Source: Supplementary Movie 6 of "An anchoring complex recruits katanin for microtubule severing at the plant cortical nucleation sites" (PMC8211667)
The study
The authors image living Arabidopsis thaliana cells, which have no centrosomes, and ask what two conserved partner proteins, Msd1 and Wdr8, do at the cortical microtubules of interphase cells.

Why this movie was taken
It is one of a set comparing GFP-tagged Msd1 or Wdr8 at the cell cortex in wild-type and mutant cells. Here the cells are wdr8 mutants (probably cotyledon pavement cells) expressing Msd1a-GFP from its native promoter; grey brightness is GFP signal. The original confocal recording took an image every 2 s for 302 s. The file appears to show kymographs rather than ordinary images: each frame plots position along one line across the cortex (horizontal) against time (vertical, probably running downwards, about 2 s per pixel row). Successive movie frames step the line through the field from top to bottom, so playing the movie moves through space, not time. A signal that stays in place would draw a vertical line. No scale bar or clock; playback is 10 frames per s.

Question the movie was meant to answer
How is Msd1a-GFP distributed at the cortex of wdr8 cells, and how long does any localized signal stay in one place?

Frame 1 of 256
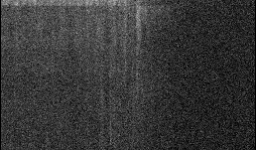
Arabidopsis interphase cells have no centrosome, so their microtubules start from γ-tubulin ring complexes scattered across the cortex, mostly on the sides of existing microtubules. In earlier plant work, a new branch stays attached at its minus end until katanin cuts it free. Msd1 and Wdr8 partner each other at spindle poles and centrosomes in fungi and animals, where they help anchor minus ends. This experiment asks whether Msd1a can still gather at discrete cortical sites, and stay there, when Wdr8 is missing.

On this first line across the cortex, Msd1a-GFP is mostly diffuse: one side carries a weak haze, probably cytoplasmic protein plus autofluorescence, while the other is near background and may lie outside the cell or the focal plane. The signal is brighter for roughly the first 12 s, then drops abruptly across the line, which suggests a focus shift more than protein release. Between the two regions, a few faint vertical tracks persist; the strongest stays clear for about 100 s before fading. Because it wavers slightly and lies at the edge of the haze, it could be a cell border or cytoplasmic strand as easily as bound Msd1a. One line cannot establish anchoring.

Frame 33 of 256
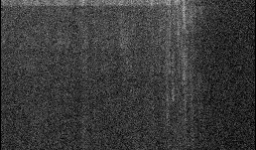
Without Wdr8, most Msd1a-GFP still looks diffuse, but some signal appears to linger at a few cortical spots. These cluster along the edge of the hazy region, which runs obliquely through the field as the sampled line advances and is probably the cell margin. Several tracks are nearly straight and last from roughly 100 s to almost the whole 302 s, and in the current frame a few lie side by side, the strongest breaking at about 60 s and returning near 100 s. A continuous cell border should draw one steady line throughout, so the shifting, interrupted tracks favour separate spots, although autofluorescent bodies remain possible.

The starts and stops are poor guides to binding. At about 145 s the haze dims across the cell while its outline widens slightly on both sides, and the spots do not shift sideways. The focal plane therefore probably sank deeper into the domed cell, which would drop inner spots from view and bring outer ones in. Visible durations may therefore underestimate residence. No microtubule or γ-tubulin marker shows whether these spots are minus ends, and only wild-type cells can show whether losing Wdr8 weakens them.

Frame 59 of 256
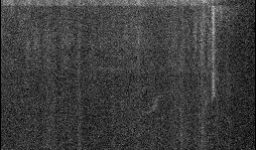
Even without Wdr8, Msd1a-GFP, or something carrying its signal, can remain at one site beside the cell margin for about three minutes. The clearest track so far runs nearly straight from about 12 to 200 s, beside the edge of the hazy region. It is absent a few lines earlier, as expected for a compact spot rather than a continuous border. It also persists past 145 s, when the haze dimmed, so that change of focus did not remove it. Its end near 200 s is sharp, and neither the cell outline nor the surrounding spots move then. Local loss of the spot, by release or bleaching, is therefore plausible, though a very small change in its depth cannot be excluded.

Another weak signal behaves differently: from about 190 to 230 s it slants away from that edge into the hazy region, crossing several neighbouring lines as it goes. This is probably a slowly carried cytoplasmic body, or less likely Msd1a on a released, moving microtubule end. Most signal remains diffuse, so persistent spots look uncommon here, though this cannot show how much Wdr8 normally contributes.

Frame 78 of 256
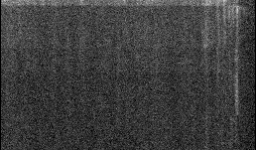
Msd1a-GFP, or whatever carries the signal, can stay near the margin of wdr8 cells for minutes. One track lasts until about 285 s, moving slightly outward near 95 s; adjacent lines resolve two neighbouring spots there, an inner one seen until about 90 s and an outer one seen afterwards. Another lasts from about 12 to 230 s on the current line.

Several inner tracks end or dim sharply near 90-95 s. Independent release should be scattered, and just then the whole cell dims while its outline widens on both sides with no sideways movement. The focal plane probably sank into the domed cell, losing inner spots and gaining outer ones, as the paired tracks show. No comparable change accompanies stops near 200-210 s, including the end near 200 s described earlier, so those need separate causes such as release, bleaching or slight local movement.

The tracks still follow the edge of the haze. There the focal plane probably grazes the curved cell surface, with a different depth sampled elsewhere. If so, my remark that spots look uncommon may partly reflect how little cortex is in focus. Material fixed at the cell margin remains an alternative.

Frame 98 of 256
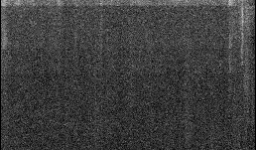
Msd1a-GFP, or whatever carries the signal, can hold one site at the cell margin for the whole 302 s without Wdr8. A few lines before the current one, the sharpest track so far runs straight from start to finish, including through the focus changes near 95 and 145 s. It is missing a few lines earlier, so it comes from something compact. On the current line, a track at almost the same position ends near 130 s. The cell makes no sideways movement then, so this is more likely a second, overlapping spot that was lost than one spot slipping between lines; release, bleaching or a small depth change could each explain the loss.

Other stops do coincide with the focus changes: a weaker inner neighbour ends near 145 s, as the haze dims, and a broad signal at the far side fades near 95 s.

Within the haze, a brief dot appears around 155-165 s on nearby lines, probably a passing cytoplasmic body. The five-minute hold suggests stable attachment, but immobile autofluorescent material would look the same.

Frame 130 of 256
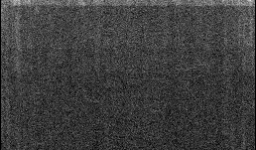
Across this stretch of the wdr8 cell, Msd1a-GFP is almost entirely diffuse, with little sign of protein gathered at compact cortical sites. The line now crosses the broad middle of the cell. The sharp margin signal is gone within about five lines, and the remaining long tracks are faint and lie near the two ends of the line, where one margin leaves the field and the opposite one enters. The clearest, near that opposite side on the current line, lasts from about 20 to 145 s. It ends as the whole cell dims, when the focal plane probably sank, so this stop says little about release.

Away from the margins, no compact signal seen so far keeps one place for as long as a minute; the longest lasts about 50 s. In the companion wild-type recording, bright Msd1a-GFP puncta do sit in the cell interior, many for one minute and some for two to five. Their absence here is what failed recruitment or retention without Wdr8 would produce. It rests on one cell of each genotype, and weak expression or a slightly deeper focal plane could contribute.

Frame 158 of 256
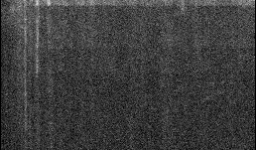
Compact, long-lived signal is sharp again on this line, now at the opposite margin of the wdr8 cell. Two tracks lie beside the edge of the haze, which borders a dark area probably outside the sectioned cell: the outer one is seen until about 265 s, weakening at times, and its brighter inner neighbour ends near 153 s. Such tracks were weak or broad for most of this stretch and sharpened over the last several lines, again only along the rim. That fits either a grazing focal plane or material fixed at the margin. Similar rim specks occur in the companion wild-type recording, so they need not show Msd1a held by a Wdr8-independent anchor.

The 153 s stop follows within seconds of the dimming at 142-150 s, when the cell outline also widens on both sides. The focal plane probably sank, which should remove inner spots and spare outer ones, as happens here. Release or bleaching remains possible because the stop comes slightly late, but the cell did not move sideways, so a slip off the line is unlikely.

Away from the margin, Msd1a-GFP stays diffuse. A dot lasting only seconds near 40 s on an earlier line was probably a passing body.

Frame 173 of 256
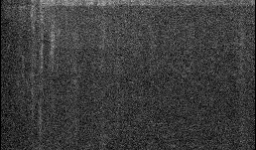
Msd1a-GFP, or whatever carries its signal, stays at several closely spaced sites along the wdr8 cell margin, while most of it remains diffuse. Two lines before the current one, the brightest track spans almost the whole 302 s with only a slight lean, more like slow cell drift than transport along a microtubule. Only a weak trace remains at that position now, so the source is small across the lines.

The current line also gives a reason to distrust track ends as release times. Two neighbouring tracks fade together at about 140-145 s, as the cell dims and its outline widens, and signal returns beside one of them at about 195 s, slightly outward. The focal plane probably sank and then crept back, since the outline narrows again over the following minute. That could return the same spot to view, or reveal a neighbour; two releases and a rebinding almost in place are not needed. Long residence therefore seems possible without Wdr8, but neither the identity of these rim spots nor attachment to microtubules has been shown.

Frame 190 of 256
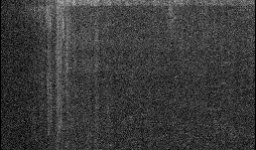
Msd1a-GFP, or whatever carries its signal, still holds several neighbouring sites along the wdr8 cell margin, and here an apparent handover comes from how closely they are packed. A few lines back, a sharp track stops near 122 s. At almost the same position on the current line, signal is bright until about 60 s, weakens, strengthens again near 100-115 s, and lasts until about 270 s. The cell makes no sideways movement around 122 s, so two spots a couple of lines apart are likelier than one slipping between lines; why the first disappeared, whether by release, bleaching or a small depth change, cannot be told. The broad central signal here lasts nearly throughout and may merge several spots.

Deeper in the cell, a thin track on an earlier line lasts to the focus change near 145 s, but it is faint and lies only just inside the speckled margin. On the current line, another interior signal slides slightly sideways and fades by about 55-60 s, while on nearby lines it can be followed a little longer. It is more like a slowly drifting body than a rigidly anchored complex. Most Msd1a-GFP remains diffuse.

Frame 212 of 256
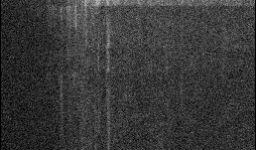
Msd1a-GFP, or whatever carries its signal, still holds compact sites for minutes near the cell margin without Wdr8. A sharp track a few lines back spans nearly all 302 s and is gone within about three lines. On the current line, another, slightly inside the margin, lasts from about 25 s to the end, dimming near 145 s without stopping.

The shared 145 s disturbance looks like a change of depth in a domed cell, which affects inner and outer spots in opposite ways. On the current line, an inner track ends there while one nearer the margin begins a few seconds later. On an earlier line, a bright outer signal fades near 55 s and returns at almost the same position near 145 s, as an inner neighbour weakens. The focal plane probably crept outward during the first minute and a half, shrinking the visible cell and dropping its outermost spots, then sank again at about 95 and 145 s. Coordinated release with binding elsewhere is unlikely.

A short track here also ends near 55-60 s, which the same slow creep could explain. Long residence remains plausible, but microtubule attachment is untested, and most Msd1a-GFP stays diffuse.

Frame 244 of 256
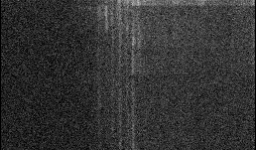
Without Wdr8, Msd1a-GFP, or whatever carries its signal, still holds a few sites near the cell margin for minutes. On the current line, one track lasts from about 60 s to the end, dimming near 148 s without stopping, and a fainter neighbour persists almost throughout.

The outermost signal ends near 55-60 s on the current line, and outer haze or tracks fade at various times in the first 90 s on several intervening lines. The cell neither moves sideways nor changes abruptly then; its visible outline narrows slowly throughout this period. The outermost spots therefore probably leave the focal plane one after another as it creeps toward the cell surface. Near 145 s, some lines again lose an inner track as an outer one begins, as expected when the plane sinks. Such track ends cannot measure residence.

Deeper inside, a dot appears briefly near 180 s at almost the same place on two lines several steps apart, probably one passing cytoplasmic body. Most Msd1a-GFP remains diffuse.

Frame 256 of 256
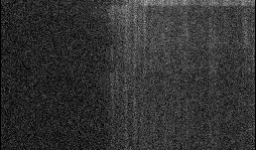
Msd1a-GFP, or whatever carries its signal, can hold a site at the wdr8 cell margin for minutes up to the end of the scan. Just after the previous line, one of its faint tracks becomes the brightest and runs nearly the full 302 s; two lines later it has faded to a weak trace, so its source is compact. On the last line only weak, crowded tracks remain.

A few stops match the focus changes. A margin track and an interior signal on different lines break or end near 95 s. At 145-150 s on the final line, an inner track fades as an outer one strengthens, as a deeper focal plane would produce.

Overall, persistent spots in this wdr8 cell are confined to the rim where the section cuts its curved surface, and companion recordings show similar specks there for both tagged proteins, in wild-type and mutant cells. They are therefore weak evidence for Msd1a anchored without Wdr8. The interior differs: wild-type Msd1a-GFP forms bright puncta lasting one to five minutes, whereas none here lasts a minute. That fits a need for Wdr8 in stable cortical localization, although focal depth or low expression could contribute and no marker shows microtubule minus ends.

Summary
Arabidopsis interphase cells nucleate microtubules from γ-tubulin complexes dispersed over the cortex. In fission yeast and vertebrates, Msd1 and Wdr8 help tether microtubules at spindle pole bodies and centrosomes [PMC10095862]; here we follow Msd1a-GFP without Wdr8. Playback moves through space, so every time given is from the 302 s recording.

Stacked together, the lines show a broad oblique cell with a speckled rim along both long margins and a diffuse interior. Compact signals lasting from one to five minutes lie almost entirely in that rim: one about 12-230 s (frame 78), others nearly the full 302 s (just before frames 98 and 212, and just after frame 244). Around frame 130 the line crosses the interior, where persistent signal is weak and broad. No compact interior signal anywhere holds for a minute.

The cell does not slip. At about 10-12, 95 and 145 s its interior dims while its outline widens on both sides about a fixed centre, and between these steps the outline slowly narrows. The focal plane probably sinks into the domed cell and creeps back, losing inner spots as outer ones appear. This makes some track ends unusable as release times. Most other ends, including those near 200 s, match no such step.

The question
Largely, with the companion recordings. In wdr8 the interior cortex has very few compact Msd1a-GFP signals, and the longest stays about 50 s. By the same search over a similar interior area, wild-type Msd1a-GFP gives 19 tracks of a minute or more, the longest 300 s. So this recording supports a need for Wdr8 in stable cortical Msd1a localization.

The rim signals do last for minutes without Wdr8, but similar rim specks appear with Msd1a-GFP and Wdr8-GFP, in wild-type and mutant cells. They do not show that Msd1a persists on microtubules without Wdr8. Limits remain: one cell per genotype, possible differences in focal depth, expression and display, and no marker for microtubules or minus ends.

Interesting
First, rim specks persist for minutes in both genotypes. They could be autofluorescent wall or cytoplasmic material, or protein lodged at the cell edge. I am confident of the persistence, unsure of its cause. Untagged wdr8 cells, a spectral scan and photobleaching recovery would separate these.

Second, the rim is probably where the section cuts the curved surface, so the specks may extend over the cell surface above the plane. The paired inner and outer changes at 95 and 145 s support this; confidence is moderate. Z-stacks with a membrane marker would test it, and would also show whether the interior cortex was in focus in both genotypes.

Third, rare interior signals move: one slants inward at 190-230 s (frame 59), and another drifts slightly during about the first minute (frame 190). Cytoplasmic bodies are likelier than Msd1a riding released microtubule ends. Confidence is low. Two-colour imaging with tubulin and organelle markers would distinguish these, with actin disruption testing streaming.

